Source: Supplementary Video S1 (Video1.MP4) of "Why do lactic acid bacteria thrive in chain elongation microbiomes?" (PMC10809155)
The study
The authors characterise, in pure culture, bacteria representing a granular-sludge bioreactor community that makes caproic acid from glucose. In 96-well plates inside an anaerobic chamber (10% CO2, 90% N2), they test lactic acid bacteria at different glucose or caproic acid concentrations, in 200 µl of medium per well with 10% inoculum.

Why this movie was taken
It is an example of the raw images from an automated live-imaging microscope (oCelloScope), which the authors checked by eye, well by well, before software turned images into Total Absorption values, an equivalent of optical density. It appears to be one field of one well, in greyscale transmitted light with no fluorescent marker. The species is not stated for this file; it is probably Limosilactobacillus mucosae G03 (the reactor isolate), possibly Lacticaseibacillus rhamnosus. The medium condition is also not stated. There are 14 frames, about 1 h apart, with a printed clock running from 00:00 to 12:59 (hh:mm). Scale bar 200 µm. The clideo.com mark is a video-editor watermark.

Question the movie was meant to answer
Does the amount of material visible in the well change over the recording, and if so when and how?

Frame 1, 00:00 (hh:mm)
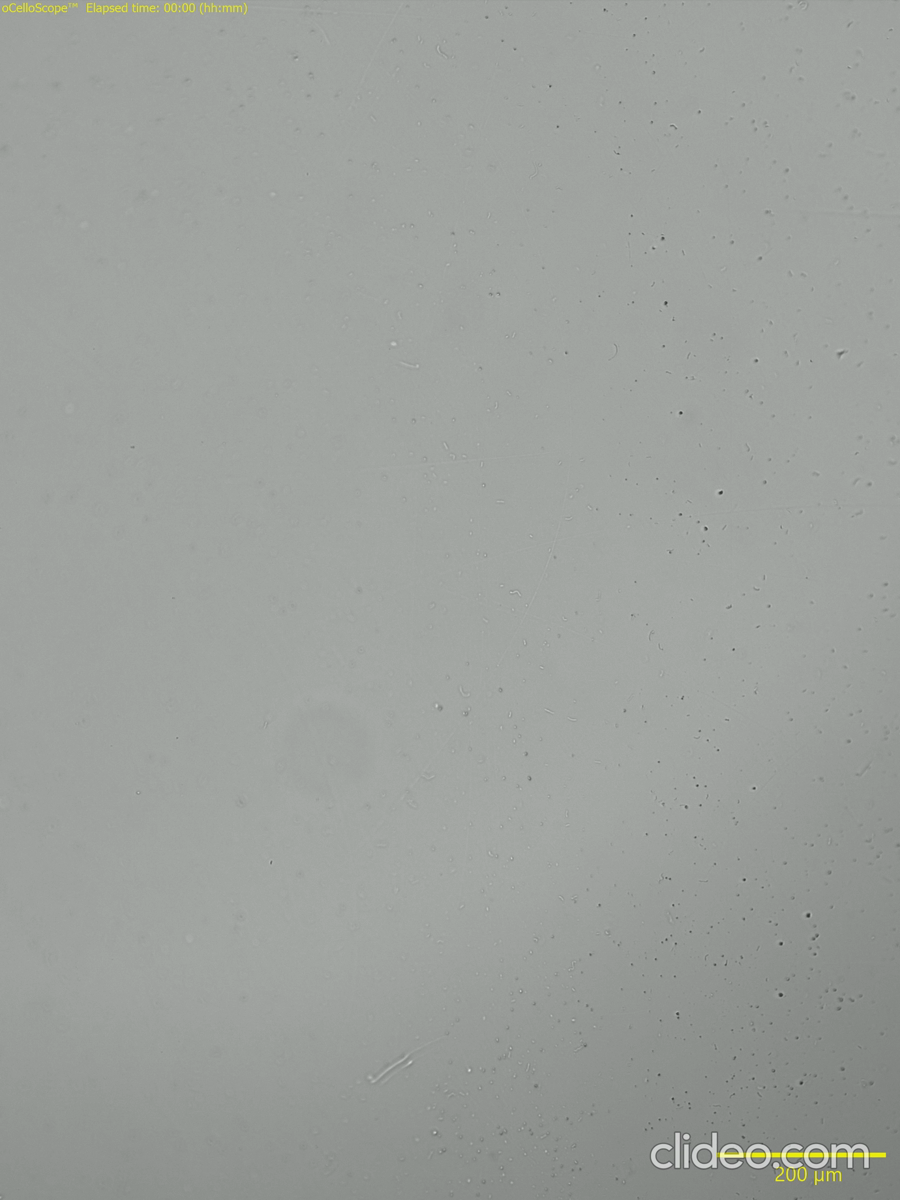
The well holds a pure culture of a fermenting lactic acid bacterium, probably *Limosilactobacillus mucosae*, freshly inoculated into anaerobic medium. Such cells do not need oxygen: they take up sugar, make ATP largely by substrate-level phosphorylation, and excrete lactate, with ethanol or acetate and CO2 as well if they are heterofermenters like *L. mucosae*. They are non-motile, so they drift and settle, and growth means elongation and division, sometimes with daughters staying joined in chains. Acid build-up, sugar exhaustion or undissociated caproic acid, which can cross the membrane and acidify the cytoplasm, would slow them. The recording asks whether this inoculum multiplies, and when; the medium here is not stated.

At time zero the population is sparse and dispersed. Isolated specks, short rods and a few curved or bent filaments, probably short chains, lie well apart with no clumps or lawn, as expected of a diluted inoculum before much growth. Some specks may be medium particles, since nothing here reports identity or viability. Cells look more numerous on one side, but the contrast flips from dark to pale across the field, so a tilted focal plane could hide many elsewhere. This sparse state is the baseline; whether the cells are in lag or already dividing cannot be told from one frame.

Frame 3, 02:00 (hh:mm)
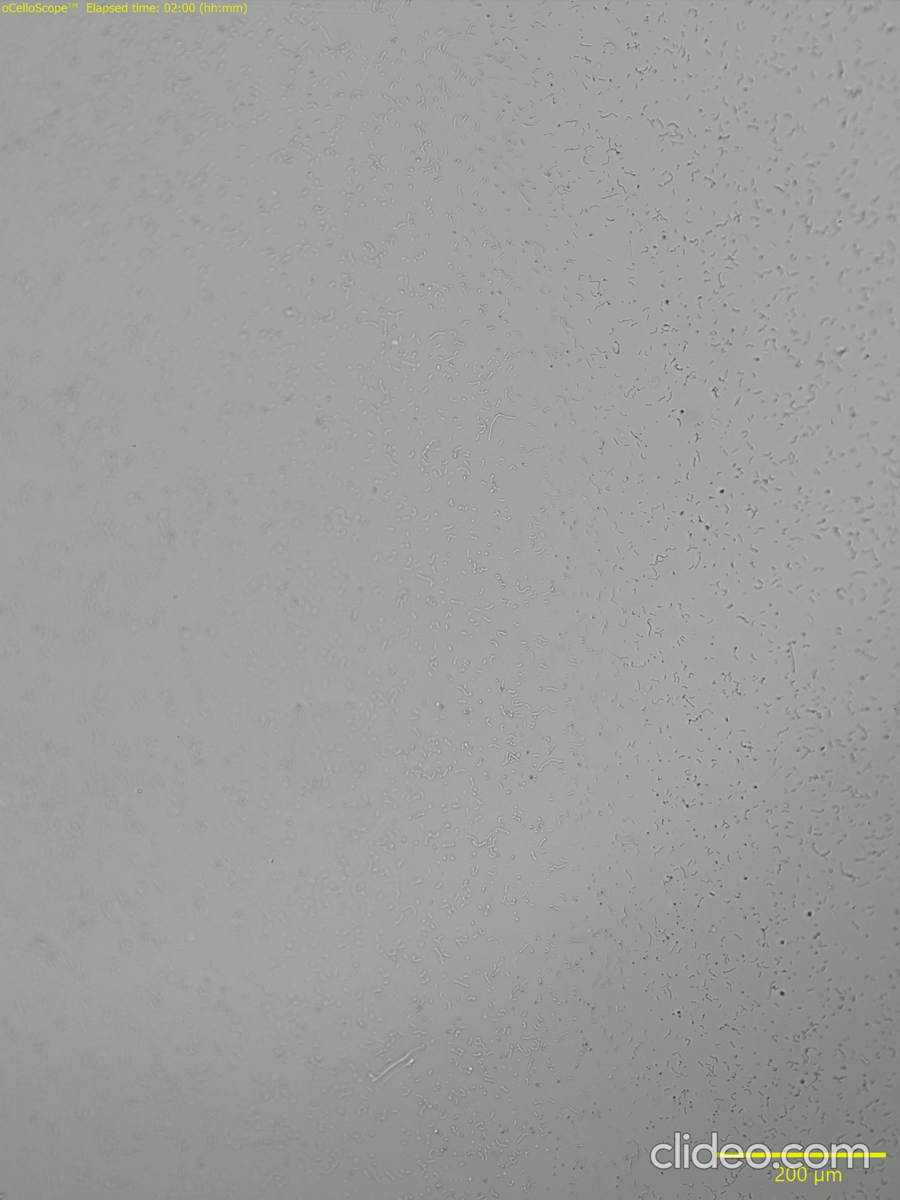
The bacterial population at the imaged plane is rising sharply, most likely because cells are both settling out of the medium and growing. In the sharply focused zone, separate rods and short bent chains more than double by 01:00 and are nearly four times as numerous as at the start by 02:00, with more blurred cells on the poorly focused side too. Dark specks that were there at the start keep their places and sharpness, so refocusing is an unlikely cause, and these specks may be inert particles or stuck cells.

In the first hour more than half of the newcomers lie clear of any earlier cell, and the count rises faster than in the second hour, although some starting specks may never divide. That fits non-motile cells sinking through the liquid on top of any division. By 02:00 more of them lie close to earlier cells and they are somewhat longer, which suggests growth as well: daughters probably divide but stay joined by wall material. Longer chains would also sink faster, so hourly frames cannot separate the two. Any lag phase was probably short, and nothing yet indicates strong inhibition.

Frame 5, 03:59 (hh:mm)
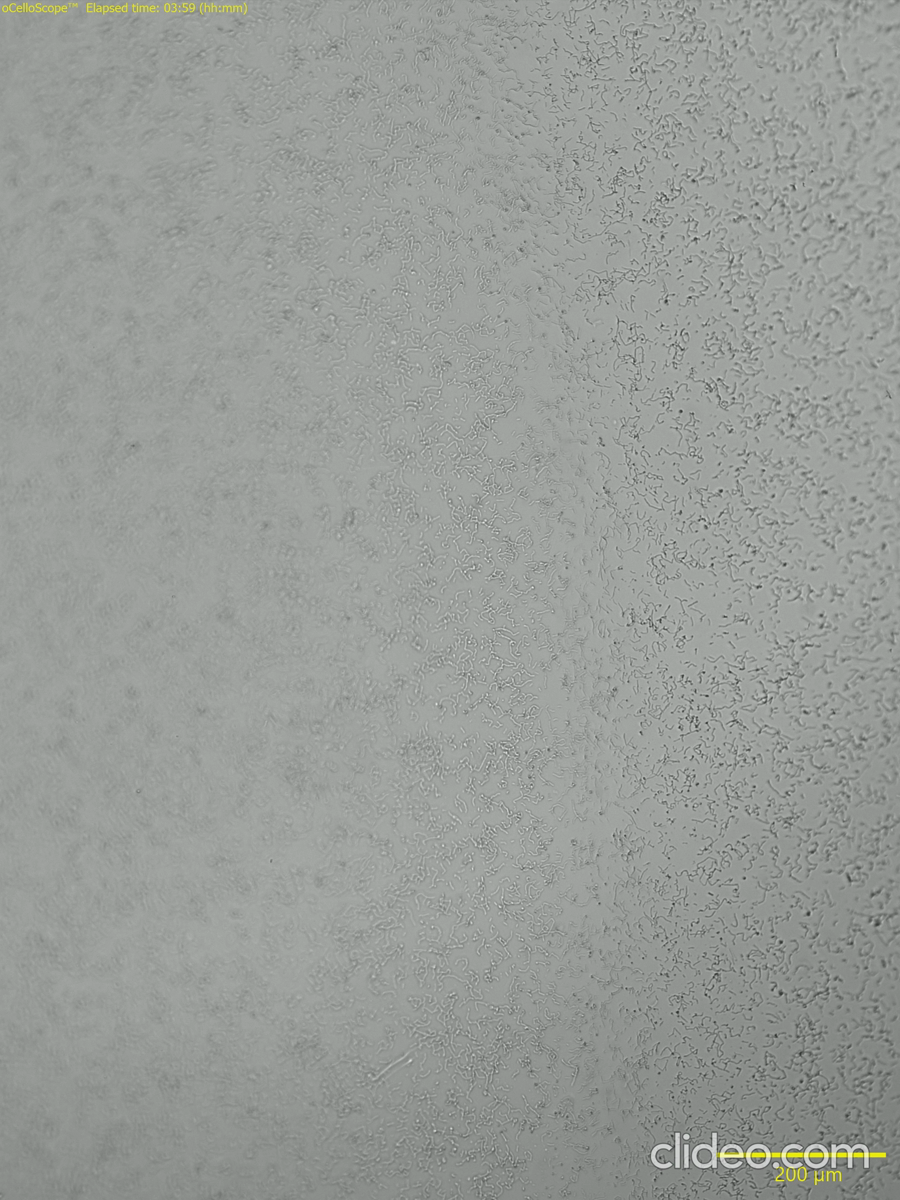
The bacteria are now very likely in active growth, multiplying faster than settling alone would readily explain. By 02:59 longer kinked chains have joined the short rods and bends, which persist between them, and by 03:59 many chains touch or cross in loose, mesh-like clusters with open gaps. The area they cover in the sharper zone grows about 1.7-fold in each hour, equivalent to doubling in roughly 75 to 80 minutes. A constant factor is what dividing cells give, whereas settling from a fixed inoculum should taper off as the liquid empties. Most additions now appear next to bacteria already there, as expected for growth in place, although cells that divide while suspended could still be sinking in.

The kinks probably form where daughters bend at incompletely separated septa; in *L. rhamnosus* GG, loss of the septal wall hydrolase Msp1 leaves daughters in much longer chains (PMC3281093). Clusters could come from chains growing in place, from entanglement or from sticky surfaces; hourly frames do not resolve which. Coarser mottling on the defocused side suggests growth there too, and the pale-looking strip between is largely a contrast reversal, not a cell-free zone. With no slowdown visible, sugar is probably still plentiful and acid not yet limiting.

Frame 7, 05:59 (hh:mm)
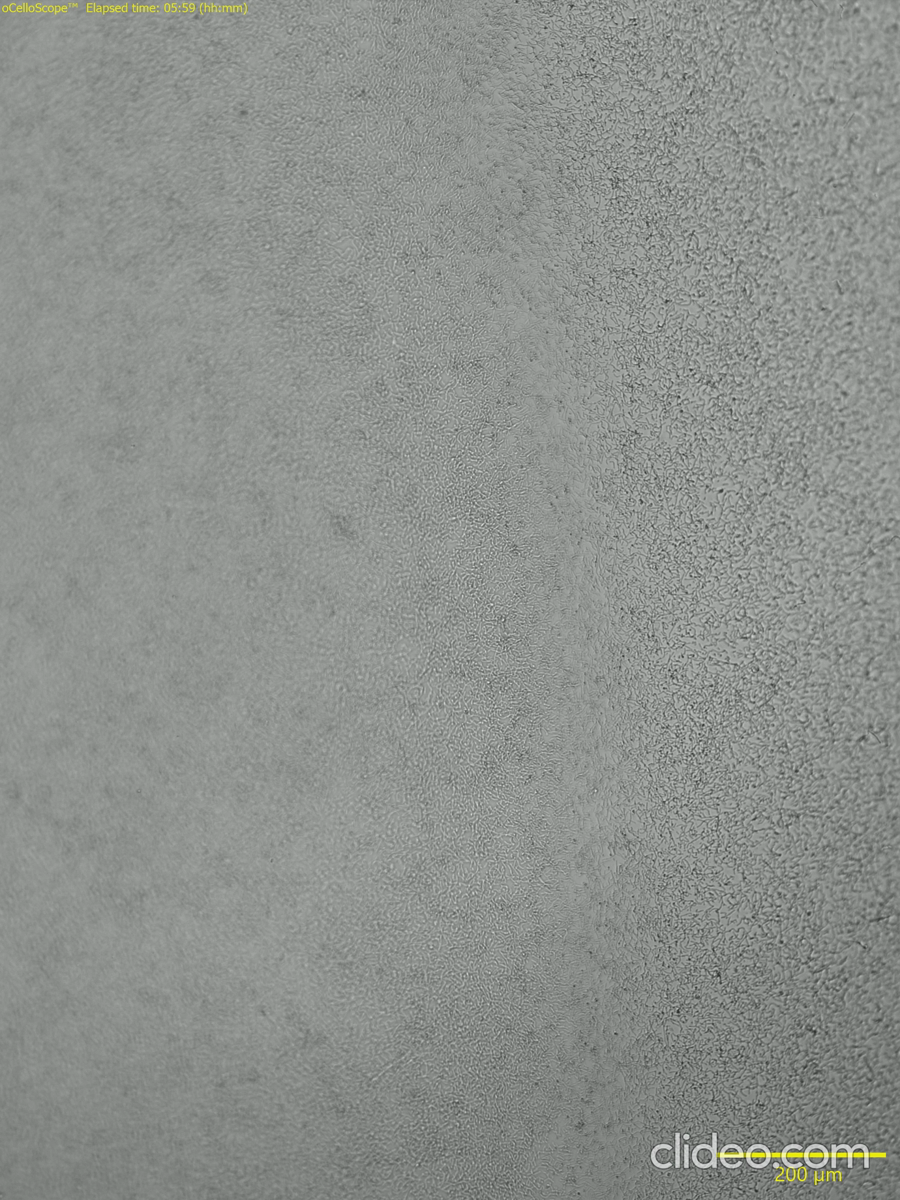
The bacteria keep multiplying and turn the open mesh into an almost continuous carpet. By 04:59 chains already fill many of the gaps; by 05:59 they overlap so much that individual chains are hard to follow and only small clear patches remain. A few dense knots stand out at 04:59. By 05:59 one has blended into its surroundings and another has loosened but stays in place, while new chains fill the gaps everywhere. So the clusters mostly merge into a mat instead of compacting, which argues against strongly sticky surfaces and favours growth in place plus continued arrival from the liquid.

The poorly focused side also fills with texture, and the whole field darkens together: transmitted light falls by about 2% in the first hour and about 5% in the second. Part of that larger step could be lamp variation, but more cells in the light path, on the bottom and in suspension, would do this. The darkening follows material that surface cover is starting to miss. Fermentation is probably acidifying the medium, so cells should be spending more ATP pumping protons out through their F-type ATPase, but no resulting arrest is visible. From here bare area is running out, so any slowing in cover could reflect crowding of the view rather than slower division.

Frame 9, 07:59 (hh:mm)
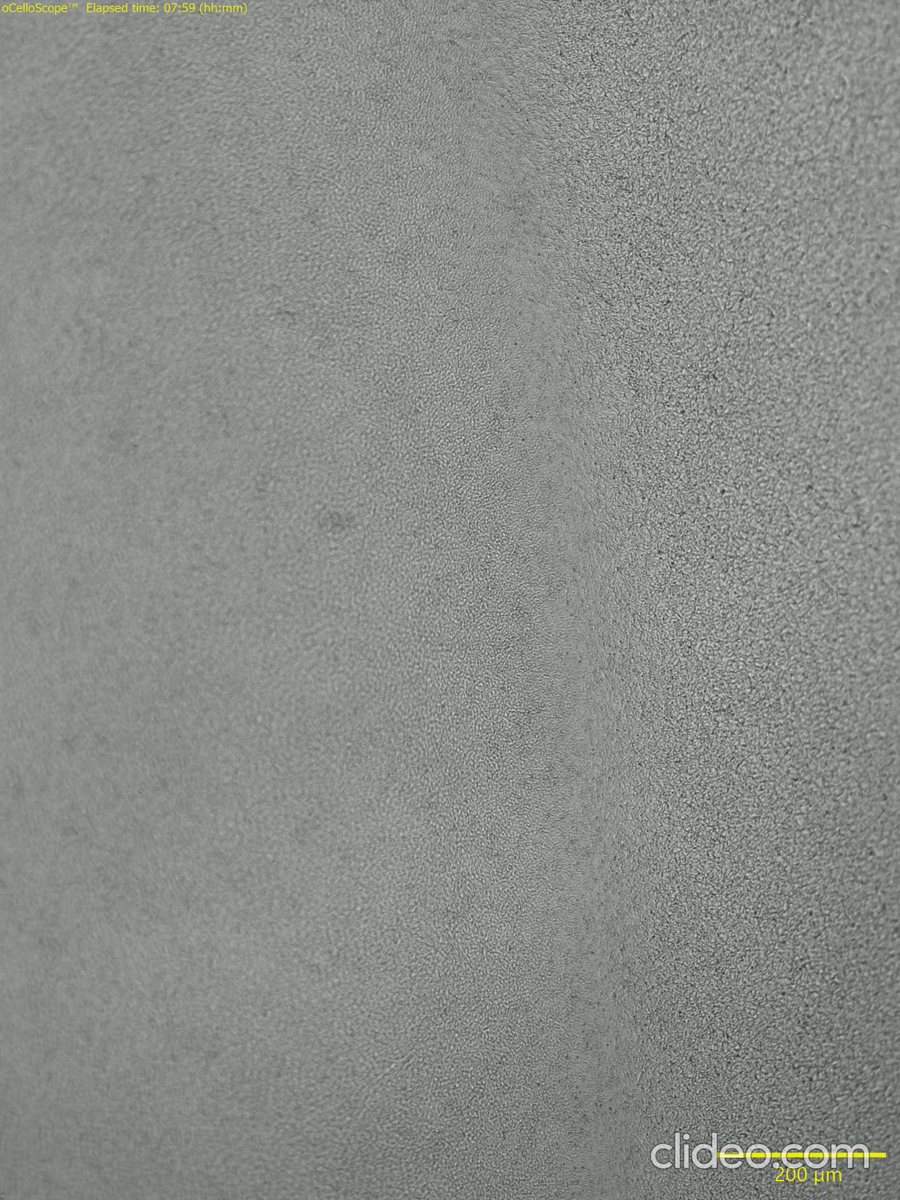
The bacteria close their carpet into a confluent layer, and further growth now probably goes into thickness and suspended cells more than into spreading. By 06:59 most of the small clear patches on the sharper side are gone. By 07:59 the kinked chains have merged into a fine, even grain in which single chains can no longer be followed. The poorly focused side becomes a little smoother, as expected if cells fill in between denser patches, although at least one dense patch remains distinct. Transmitted light does not fall in the first hour, then drops by about 3% across the whole field in the second, consistent with more cells scattering light.

Cover hardly rises now, but a covered surface would look much the same while cells kept dividing on top or in the liquid. Cover therefore no longer tracks cell number, and the light lost through the well becomes the better, though indirect, guide. The pause followed by a renewed fall does not show a stop. Growth may be starting to slow as acid builds up and sugar falls, but these frames cannot date entry into stationary phase.

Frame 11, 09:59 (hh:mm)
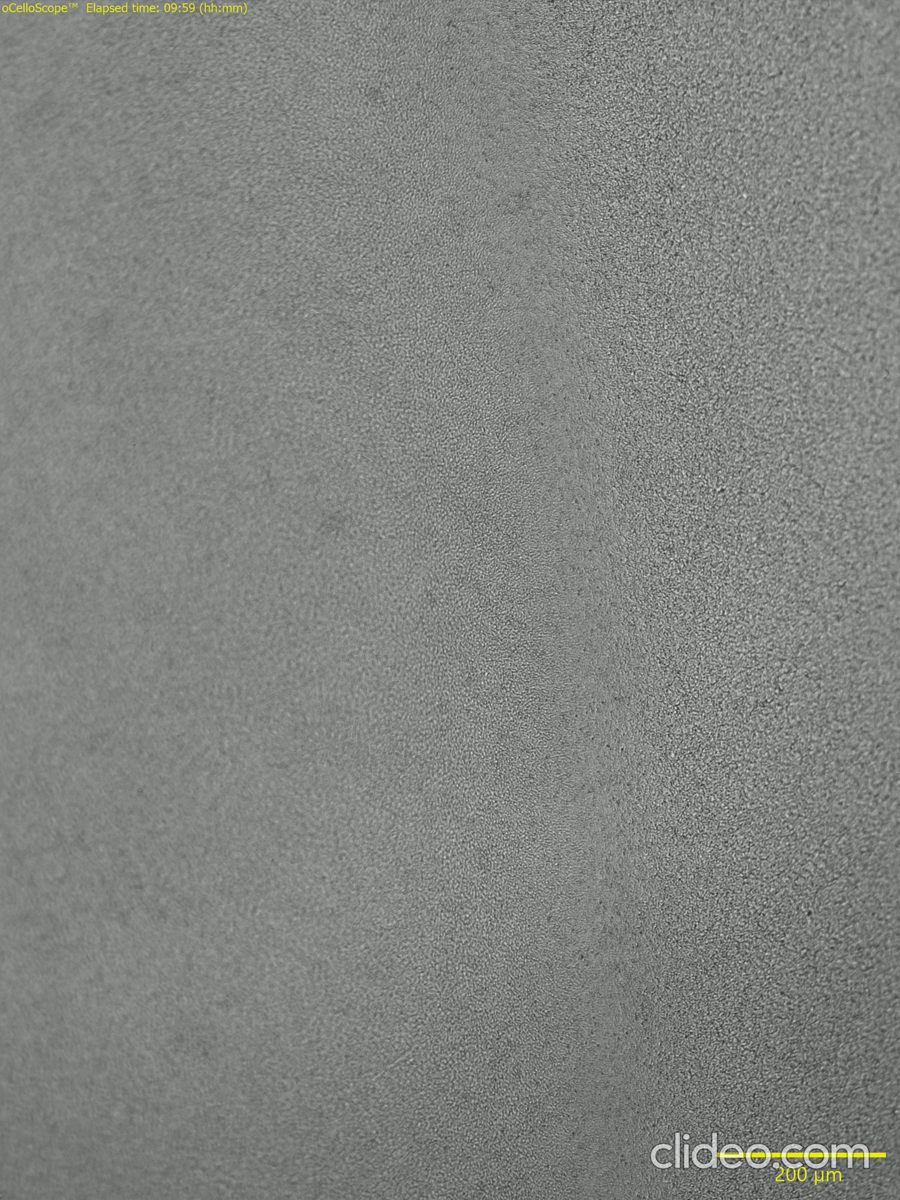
The bacteria hold their confluent layer and are probably still adding cells that the covered surface no longer shows. Transmitted light falls by about 3% in each hour and by a similar amount across the whole field, as in the hour before. This fits extra scattering by cells in the layer or the liquid. The zone of sharpest focus stays put, so defocus is an unlikely cause, but a steady fall in lamp output cannot be excluded. The packed grain becomes slightly finer and its pattern is almost completely replaced between hourly frames, so cells in the layer are probably being added or rearranged, while a broad dense patch on the poorly focused side stays where it was.

Growth is probably slower than in the first six hours: light loss measured from the start now rises by about a fifth per hour, whereas cover earlier rose about 1.7-fold. Light loss need not stay proportional to cell number in a dense well, so the comparison is rough. Undissociated lactic acid crossing the membrane and acidifying the cytoplasm leaves less energy for growth (PMC5701932), and falling sugar would act the same way. No clearing, holes or peeling appears, so there is no sign of large-scale lysis or detachment. No gas bubbles are visible either, but CO2 from heterofermentation can stay dissolved or escape.

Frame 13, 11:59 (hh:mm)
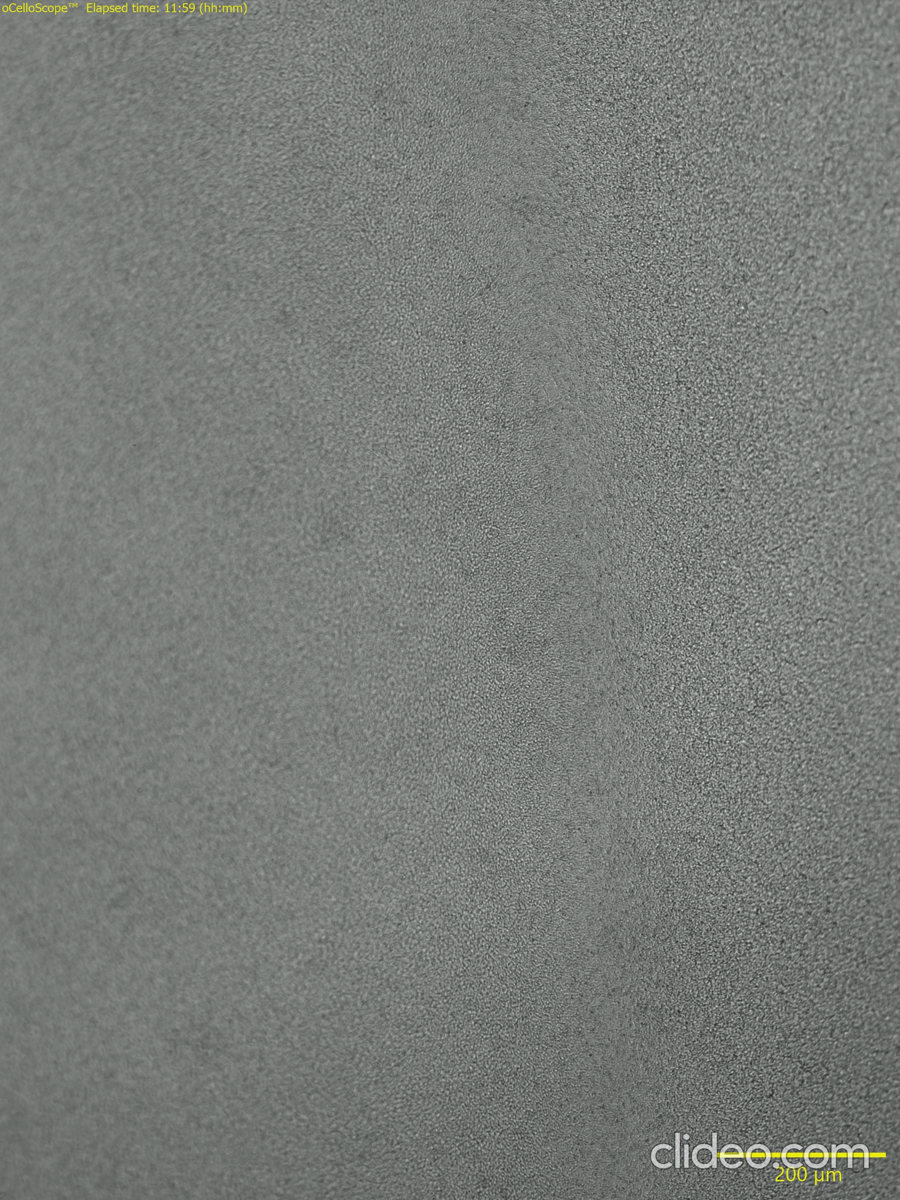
The bacteria have probably not stopped adding biomass, even though the surface of the confluent layer looks much the same. At 10:59 and 11:59 the texture is closed and evenly grained, as before, yet the whole field dims by about 3% in each hour, close to the pace of the two hours before. More cells scattering light, in a thickening layer or still suspended, would explain this; slow lamp drift remains possible because the field has no cell-free reference. The fine grain again differs almost completely between hourly frames, which fits cells being added, arriving or shifting. Broader darker patches, probably slightly thicker spots, stay roughly in place, so the mat is neither swept away nor collapsing into clumps.

Relative to the light already lost, each hour now adds less, so the average cell is probably dividing more slowly, as expected when acid rises or sugar runs down. Lactic acid bacteria can also ferment without growing: in non-growing *Lactococcus lactis*, glucose use continued at acid pH but was less than half as fast at pH 4.8 as at 6.5 (PMC3700934). Intact but inactive cells would still scatter light, so the dimming reports biomass and not how many cells remain metabolically active.

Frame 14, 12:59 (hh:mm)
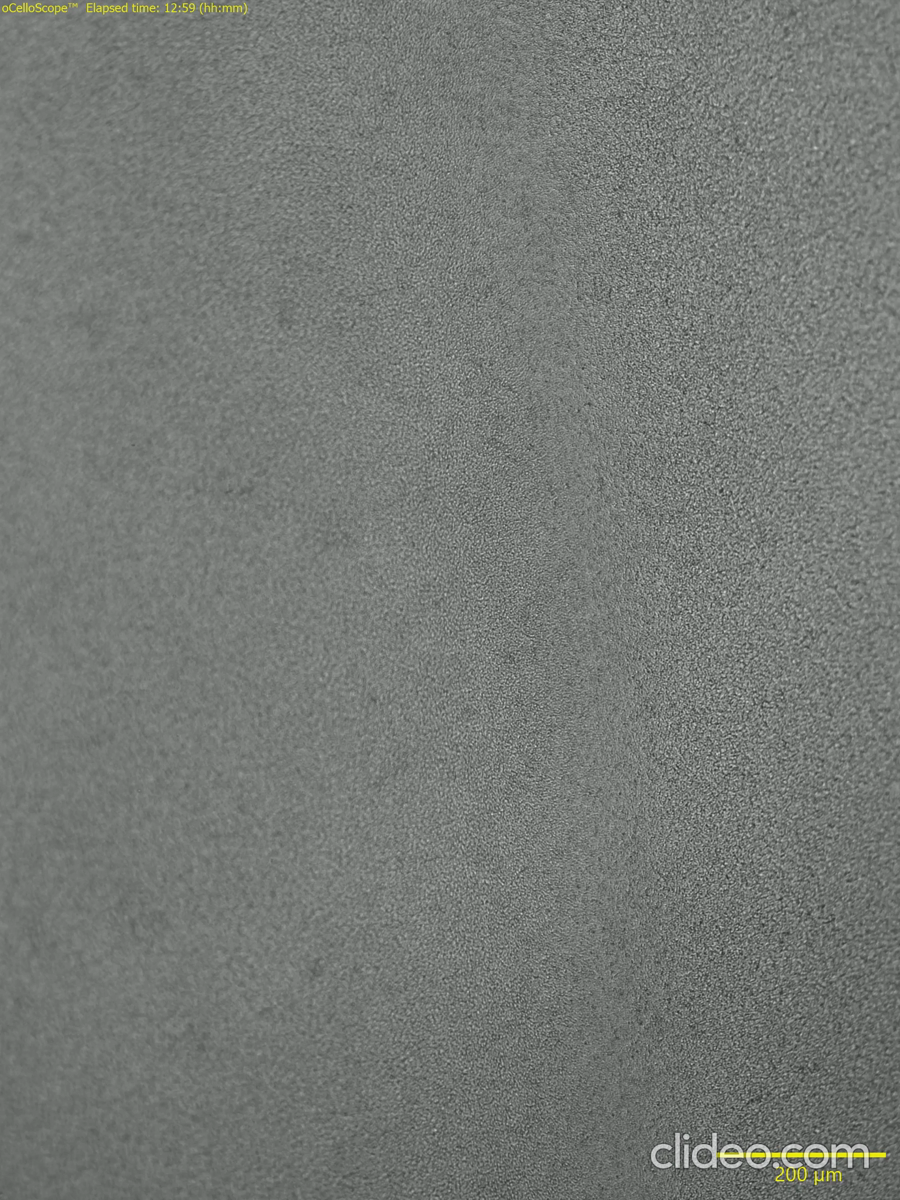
The bacteria probably continue to add biomass in the last hour, but more slowly. The layer stays confluent and finely grained, yet transmitted light falls by a further 2.5% or so, the smallest hourly drop since 07:59. Several darker patches are still recognisable near their earlier positions, while the fine grain between them is again largely new. The focus changes little, so this more likely reflects cells added or shifted within a deep layer. No holes or clearing suggest mass lysis or detachment.

Visible cover therefore rises from scattered cells to near-complete in about six hours and closes by about eight, but light loss goes on rising to the end. It reaches about 10% of the starting light at 05:59, 18% at 09:59 and 25% at 12:59, so more than half comes after the carpet is almost continuous. If this is scattering by cells and not lamp drift, the culture is slowing, probably through acid or spent sugar, but has not reached a clear plateau. If the 10% inoculum came from a fully grown culture, only three to four doublings would restore that density, so slowing within hours is plausible. Without the medium condition, this curve cannot reveal how glucose or caproic acid affected growth.

